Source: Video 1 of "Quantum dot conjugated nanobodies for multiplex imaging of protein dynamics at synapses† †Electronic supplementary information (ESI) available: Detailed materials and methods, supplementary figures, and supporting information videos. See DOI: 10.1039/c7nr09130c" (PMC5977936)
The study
The authors couple quantum dots (QDs) to small anti-GFP nanobodies and use them to follow single tagged membrane proteins in cultured cells and brain slices.

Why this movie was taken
It is the untreated condition of an experiment that also used Cytochalasin D, which depolymerizes actin filaments. Dissociated rat hippocampal neurons (embryonic day 18) express the adhesion molecule NrCAM with an extracellular GFP tag and are imaged live at about 2 days in vitro. Green is GFP-NrCAM, which shows the growth cone of a developing axon; red is 605 nm QD-nanobody bound to GFP-NrCAM at the cell surface. Widefield microscope, 60x objective, heated perfusion (35–37 °C). Single panel, 200 frames. Frame interval and scale are not given for the movie; no clock or scale bar is printed.

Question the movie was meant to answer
How, if at all, do QD-labelled NrCAM molecules move on the growth cone of an untreated neuron?

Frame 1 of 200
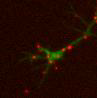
The axon of this young hippocampal neuron ends in a growth cone, the motile tip that senses the substrate and pulls the axon forward. GFP-NrCAM, an L1-family adhesion molecule, outlines a compact central body, the thin axon shaft behind it, and several slender processes in front and below that are probably filopodia. GFP is strongest in the body, where the cell is thicker and may also hold NrCAM in internal vesicles. The QD-nanobodies bind the extracellular tag, so they report only the surface molecules: spots sit on the body and its edge, along the filopodia and on the shaft.

In growth cones generally, actin assembles at the leading edge and flows rearward, driven by polymerization and myosin. L1-family proteins can diffuse in the membrane, couple to this flow through their cytoplasmic tails, or be held by adhesion or ankyrin. The experiment asks which of these behaviours single NrCAM molecules show while actin is intact, if this is indeed the untreated cell.

At this moment the growth cone is spread with several processes extended, and surface NrCAM is labelled sparsely enough to follow many individual spots, though those at the neck and front edge lie close together. Two spots lie off any visible membrane; they may be QDs stuck to the substrate or NrCAM on processes too thin to see. One frame cannot yet show motion.

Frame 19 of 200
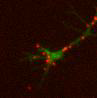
Surface NrCAM is moving in more than one way inside a GFP outline that does not change, even in its finest filopodia. That outline may therefore be a single reference image and cannot show whether the cell itself moved. The clearest run is on a side filopodium of the axon shaft: one QD-labelled molecule travels steadily inward through about frame 14, covering most of a body length, then holds near the base. Persistent inward travel is what coupling to retrograde actin flow, probably through NrCAM's cytoplasmic tail, would produce, though diffusion along a narrow process can occasionally give a run this long.

Other molecules behave differently. On the upper front filopodium the outer molecule holds near the tip, while its neighbour slides toward the body from about frame 14. The middle front molecule barely shifts, suggesting anchorage or confinement, and a spot midway along the shaft also holds still. At the neck, one bright molecule moves toward the body in the first frames, after which the neck signal makes only small back-and-forth excursions.

The isolated spot beside the body apparently reaches the body's lower edge within two frames, so it was probably mobile rather than stuck to the substrate. The distant spot drifts slightly inward, perhaps on a filopodium too thin to resolve.

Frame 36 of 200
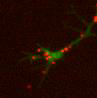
Surface NrCAM shifts rearward at several places, though not all of it stays there. A QD-labelled molecule just ahead of the growth cone body jitters, then joins the spots along its front edge. Those margin spots themselves reach onto the body around frames 27–33, then return to the edge and end more tightly grouped, so the entry was reversible. The upper spot holds its place for most of the interval, then moves quickly bodyward at the end. It finishes beside the visible filopodium, so it may lie on another thin process. Such pausing then moving could reflect intermittent coupling to actin flow, but diffusion could do the same.

The lower filopodium's spot goes outward, back and outward again, as a diffusing molecule would. The middle front spot and those at the neck barely shift, consistent with tethering or confinement. Farther up the shaft, one molecule moves toward the soma until it is indistinguishable from its neighbour. The side-filopodium molecule lingers near the base, then vanishes, perhaps by blinking.

The distant spot wanders without net direction, so its earlier inward shift was not evidence of transport.

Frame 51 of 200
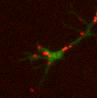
Surface NrCAM keeps exchanging between filopodia and growth cone body, and several of this interval's excursions reverse. The lower filopodium's molecule is the exception: it steps inward, pauses, then advances nearly to the base before it is no longer seen separately. It may have joined the spot now at that base, which slid there along the body's lower edge, or its QD may have blinked. Intermittent coupling to retrograde actin flow would fit this stop-and-go path, but diffusion still could, especially given its earlier outward steps.

On the side filopodium, a spot reappears near the base around frame 40, holds, then starts outward at the end. If it is the molecule that ran inward earlier, its QD had blinked and its direction is now reversing.

At the front, a molecule appears to leave the body's edge, approach the upper spot, then return, though overlap makes its identity uncertain. The upper spot stays near the tip and ends slightly farther out. The middle front spot jumps bodyward, then drifts partly back, so it is mobile within limits rather than firmly tethered, as I had allowed. Such reversals favour confined diffusion over steady transport. Neck molecules again hardly move.

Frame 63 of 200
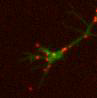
Surface NrCAM moves from the front margin onto the growth cone body in this interval, but on a side filopodium of the shaft it runs the other way. One QD-labelled molecule leaves the front edge early, crosses onto the body and then stays near its centre. The bright group ahead of the body follows it rearward to the margin, then separates into spots strung along that edge. Rearward entry followed by a pause is what actin-flow coupling, then release or trapping in the central domain, would give. Endocytosis after arrival is also possible, and these images cannot exclude it.

The side-filopodium molecule meanwhile travels outward along the same process, retracing much of the early inward run at about the same pace. If it is the same molecule, this reversal weakens retrograde flow as the cause of that run and suits diffusion along the process.

Where a side filopodium meets the axon shaft, another molecule lingers, then shifts abruptly onto the shaft and stays there. That step resembles diffusion or a brief coupling more than steady transport.

On the lower filopodium, a spot reappears beyond the base and the base spot ends farther out, so arrival at the base is not final. Blinking could explain the reappearance. The upper spot moves back out to its tip, and the middle one shifts only slightly bodyward.

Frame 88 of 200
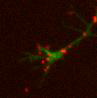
Surface NrCAM mostly shuttles back and forth in this interval, which points to diffusion with transient confinement more than sustained rearward transport. The spot near the body's centre is soon seen at the front margin, later on the body again, then back at the margin. If this is one molecule, my earlier suggestion of trapping or endocytosis after arrival now looks unlikely. The shaft molecule I said had settled also keeps moving: it jitters near the side-filopodium junction, slides toward the growth cone, then returns. On the side filopodium, the outward run ends near the tip by about frame 67, and a molecule then stays there.

The middle front molecule shows the clearest net bodyward drift, reaching close to the margin before partly reversing. Brief coupling to actin flow could contribute, but a biased pull is not required. On the lower filopodium, the outer molecule holds almost still, probably tethered, while its inner neighbour slides both ways. Additional spots appear between the upper and middle ones and above the upper filopodium; blinking or separation from overlapping spots could explain them.

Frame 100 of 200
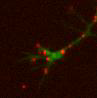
Surface NrCAM now moves outward at several sites, against the direction that retrograde actin flow would carry it. The middle front molecule makes the largest excursion: it steps away from the body, comes partly back, then travels out along the middle front filopodium, fastest at the end. That undoes the bodyward drift I noted earlier, so any coupling to flow was brief; diffusion explains the path more simply. The upper spot likewise dips toward the body before returning to its tip.

At the front margin, labelled molecules strung along the edge resolve into two spots. The lower one holds its place, probably trapped or anchored, while the upper one shifts outward to the root of the upper filopodium. On the lower filopodium, the inner molecule slides out to its outer neighbour until they overlap, and the combined signal then lengthens along the process.

The side-filopodium tip spot also drifts outward, but the thin filopodium may itself be moving, which the unchanging GFP outline cannot show.

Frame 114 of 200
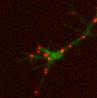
Surface NrCAM still shows no shared direction of travel, and the largest displacement is off the growth cone body. The distant molecule moves slowly, then fast, toward the line of the lower filopodium, and stops just beyond its visible end. Earlier I called its path wandering; a directed run followed by a stop fits a QD carried on a sweeping filopodium too thin to see, though diffusion along such a process is possible.

At the neck, the labelled group shifts toward the growth cone, and one molecule separates from its neighbour, appears on the body's rear edge, then is no longer distinct. Neck molecules that hardly moved before are therefore mobile. The lower margin spot fades out and returns at the same place, as a blinking QD on an anchored molecule would.

The middle front molecule steps outward again and holds, while the side-filopodium spot moves inward, reversing its earlier drift. The upper spot again dips bodyward and returns, and the lower-filopodium pair stays put.

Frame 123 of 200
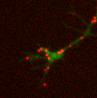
Surface NrCAM travels both toward and away from the growth cone body, sometimes along the same filopodium. The distant molecule advances onto the visible outer part of the lower filopodium, which supports my guess that it belongs to this process, then shifts sideways off that line at the end. The membrane outline does not follow it, so either the filopodium moved without the GFP image showing it, or the molecule sits on another, unresolved process. Flow coupling or diffusion could explain the approach.

Nearer the body, the lower pair separates: the inner molecule runs almost to the base, then slips partly back, while its partner shifts little. The middle front molecule wavers bodyward, then moves quickly outward past its earlier position.

At the neck, a molecule again enters the rear of the body, then swings back along its upper edge. At the front margin, one molecule slides to the upper filopodium's root, while the lower margin spot stays, consistent with anchorage. This mixture favours diffusion with local trapping.

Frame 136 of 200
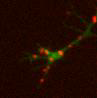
Surface NrCAM moves mostly toward the growth cone body late in this interval, though the molecules do not start together. The middle front molecule holds far out at first, then runs inward, fastest at the end, undoing much of its earlier outward excursion. The distant molecule first swings sideways and outward, then reverses and climbs back along the lower filopodium's line. Coupling to retrograde actin flow could drive either inward run, but the pause and the reversal suit brief engagement or diffusion better than steady transport. A swaying filopodium could add the sideways part, though nothing in the membrane image shows one.

At the front margin, the lower spot I called anchored creeps a short way onto the body's lower edge, so it was only loosely trapped. Its upper neighbour disappears as the signal at the upper filopodium's root brightens; it may have slid there, or blinked.

The neck pair closes into one signal, the inner filopodium pair hardly shifts, and the side-filopodium tip spot drifts outward.

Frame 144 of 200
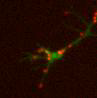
Surface NrCAM again travels in opposing directions, and the distant molecule undoes its recent climb: it runs quickly outward along the lower filopodium's line early on, then holds and creeps back slightly. An outward run opposes retrograde flow, so diffusion or extension of the filopodium's unresolved outer part is more likely; this weakens the case that flow coupling drove the climb.

At the front margin, the signal at the upper filopodium's root fades as a spot appears on the adjoining edge late in the interval, ending just above the lower spot. One molecule probably slid along the margin, supporting lateral exchange between root and margin, though blinking could mimic it. The lower spot returns from the body to that edge, as loose trapping would allow.

On the shaft, one molecule moves away from the growth cone to the side-filopodium junction and lingers. The neck signal lengthens toward the axon, and the shaft cluster nearest the soma resolves into several spots. The middle front molecule only wavers, its inward run over.

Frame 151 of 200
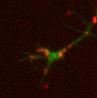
Surface NrCAM redistributes along the growth cone's front edge without a shared inward drift. The two margin molecules first hold still, then come together and shift toward the upper filopodium's root, where their signal ends up, leaving the lower margin bare. Part of the signal briefly reaches onto the body on the way. The lower molecule's trap was therefore temporary, unless its QD has blinked off, and sideways movement along the edge fits diffusion better than rearward flow.

Elsewhere, the neck signal splits: one molecule settles on the body's rear while another stays on the axon. The shaft molecule moves to the filopodial branch point, then jitters there. The middle front molecule dips inward, then moves outward and holds. On the lower filopodium, the inner signal fades, returns and lengthens, possibly two molecules separating.

The distant molecule climbs slightly, then jumps sideways off the visible filopodium's line. This weakens my assignment of it to that process, unless an unresolved tip bent.

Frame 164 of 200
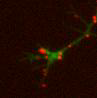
Surface NrCAM moves toward the growth cone body or axon shaft on three filopodia, but in short steps at different times. The middle front molecule jumps bodyward at the start, then merely wavers. Later the upper filopodium's outer molecule, after briefly separating, moves inward and joins its neighbour in a compact group that holds, while the side-filopodium tip molecule slides toward the shaft. Brief coupling to retrograde actin flow could give such step-and-hold paths, but diffusion with transient trapping could too.

At the front edge, signal reappears between the upper filopodium's root and the body, then settles on the front margin close to the stretch I had called bare. A molecule was probably retrapped there, though blinking could mimic its return.

The neck molecule moves from the axon onto the body's rear, ending as one of two spots there, and the branch-point molecule steps toward the growth cone late. The lower filopodium's signal repeatedly resolves into two spots, supporting two molecules. The distant molecule barely moves.

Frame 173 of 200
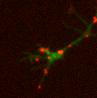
Surface NrCAM at the rear of the growth cone body shifts toward the axon. Early on, the two rear molecules draw together, signal briefly reaches into the neck, then they settle as one overlapping group at the body's upper rear corner, leaving the lower rear edge bare. Soma-ward travel is the direction retrograde flow would give, but the partial return from the neck suits diffusion with local trapping as well.

Filopodial molecules still disagree. On the upper filopodium, the compact group stretches, and late on one molecule separates toward the root. The lower filopodium's pair closes up as its outer signal moves inward. The side-filopodium tip molecule instead steps outward, holds, then moves farther out, undoing its shaftward slide. The middle front molecule shifts sideways, then stays.

The distant molecule fades, returns nearby, then moves outward and sideways until it lies at the end of the visible lower filopodium. That again fits a molecule on this process, but since its position crosses that line in both directions, an unresolved moving tip or a separate thin process remains possible.

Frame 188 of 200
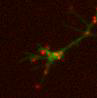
Surface NrCAM at the rear of the growth cone spreads forward over the body, against the direction retrograde actin flow would carry it. The group at the upper rear corner first holds while signal appears on the lower rear edge, then late on the upper signal extends toward the body's centre and the lower spot shifts inward. This weakens flow as the reason those molecules had gathered at the rear; diffusion with temporary trapping explains both phases.

On the upper filopodium, signal reaches the root midway, retreats toward the outer molecule, then leaves a faint spot at the root and another beside the filopodium, so its path probably reversed. The middle front molecule holds, then steps outward late. The lower pair first overlaps as one compact spot, then stretches toward the body late.

The distant molecule swings sideways by about half a body length and returns, as a bending filopodial tip could make it do, though no visible membrane follows it. The spot midway along the shaft dims, returns in place and then vanishes, as a blinking QD on an anchored molecule would.

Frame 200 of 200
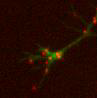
Surface NrCAM on the body redistributes again, and the forward spread I noted at its rear does not last. Signal reaches across the body midway, then a group regathers at the rear while a spot settles at the lower front margin. Opposite endpoints on one small body suit diffusion with local trapping better than rearward flow.

On the lower filopodium, the two molecules separate, one near the base, then both fade and return, one ending at the base again. Blinking or brief departure could explain the gap. The side-filopodium tip molecule slides shaftward late, the middle front one creeps outward, and the distant one jumps sideways. The anchored shaft molecule reappears in its old place midway along the shaft, holds, then goes dark again, while the branch-point molecule takes one early step, then stays.

Over the movie, NrCAM appears mobile and reversible, with temporary trapping and perhaps brief flow coupling. If identities hold, the middle front and side-filopodium molecules end within about a quarter of a body length of where they began. Without calibrated tracking or the drug comparison, actin's contribution remains unresolved.

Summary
NrCAM is a membrane adhesion molecule that can diffuse, bind partners, or couple to actin, which in growth cones generally flows rearward. Here GFP-NrCAM outlines an axonal growth cone, while QD-nanobodies show its surface molecules redistributing across frames 1–200 (no time scale given). The GFP outline never changes, even in QD-free filopodia, and may be a single reference image, so the movie cannot tell whether the growth cone advanced. Early on, some molecules travel inward: along a side filopodium by frame 14, and from the front margin onto the body by frame 63. On that same side filopodium a molecule then runs outward between about frames 50 and 67, at the pace of the inward run. By frame 88 the apparent body entry has reversed, and around frame 100 several molecules move outward. The middle front molecule goes far out by frame 123, then runs inward by frame 136. Margin molecules hold, then move off by frame 151, while the neck group shifts onto the body's rear from about frame 95 and shuttles there until frame 200. One shaft molecule stays fixed throughout. A mobile pool with temporary trapping fits best, perhaps with brief flow coupling.

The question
The movie answers partly. Surface NrCAM clearly moves: molecules jitter, pause, travel along filopodia, and exchange between filopodia, margin, body and neck. Averaged over tracks, mean-square displacement rises almost in proportion to elapsed frames at first, then more slowly, as diffusion with confinement would give. Inward runs (frames 1–14, 51–63, 123–136) are compatible with retrograde actin flow, but outward runs (50–67, 88–123, 136–144) and repeated reversals argue against sustained rearward transport as the dominant behaviour. Holding followed by release at the front margin (114–151) shows temporary confinement. The movie cannot separate diffusion from brief flow coupling, because blinking and overlap blur identities and there is no time or distance scale to set against measured actin flow, about 4.5 µm/min in rat hippocampal growth cones (PMC6080949). In the paper's other growth-cone movie, presumably the Cytochalasin D cell, most spots hold their place. That contrast would make NrCAM mobility actin-dependent only if scale, frame interval and surface-stuck QDs are comparable, which is not stated, and the identity of both files is itself inferred.

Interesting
1. Molecules repeatedly pause at the front margin, near filopodium roots, and at the axonal branch point, and one spot midway along the shaft never moves. Adhesion or ankyrin might hold them; NrCAM binds ankyrin reversibly, and EphB2 phosphorylation of its binding motif prevents this (PMC3759449). Membrane geometry could also slow exit. I am moderately sure of the pausing, not its cause. Dwell-time maps with ankyrin-binding mutants and an inert membrane GFP would test this.

2. Signal stays at the neck until about frame 95, shifts forward onto the body's rear by about frame 115, and remains mostly there, opposite to the direction retrograde flow would carry it. This may be net forward exchange into the growth cone, or chance among few molecules. I am moderately sure of the shift, not of its meaning; two-colour tracking across many growth cones would help.

3. The distant molecule wanders beyond the visible lower filopodium, joins its outer part around frames 118–122, then repeatedly crosses its line sideways while the membrane image stays fixed. It may report NrCAM on a thin, sweeping outer process that the GFP image does not capture. Confidence is low to moderate. Simultaneous time-resolved membrane and F-actin imaging would test it.

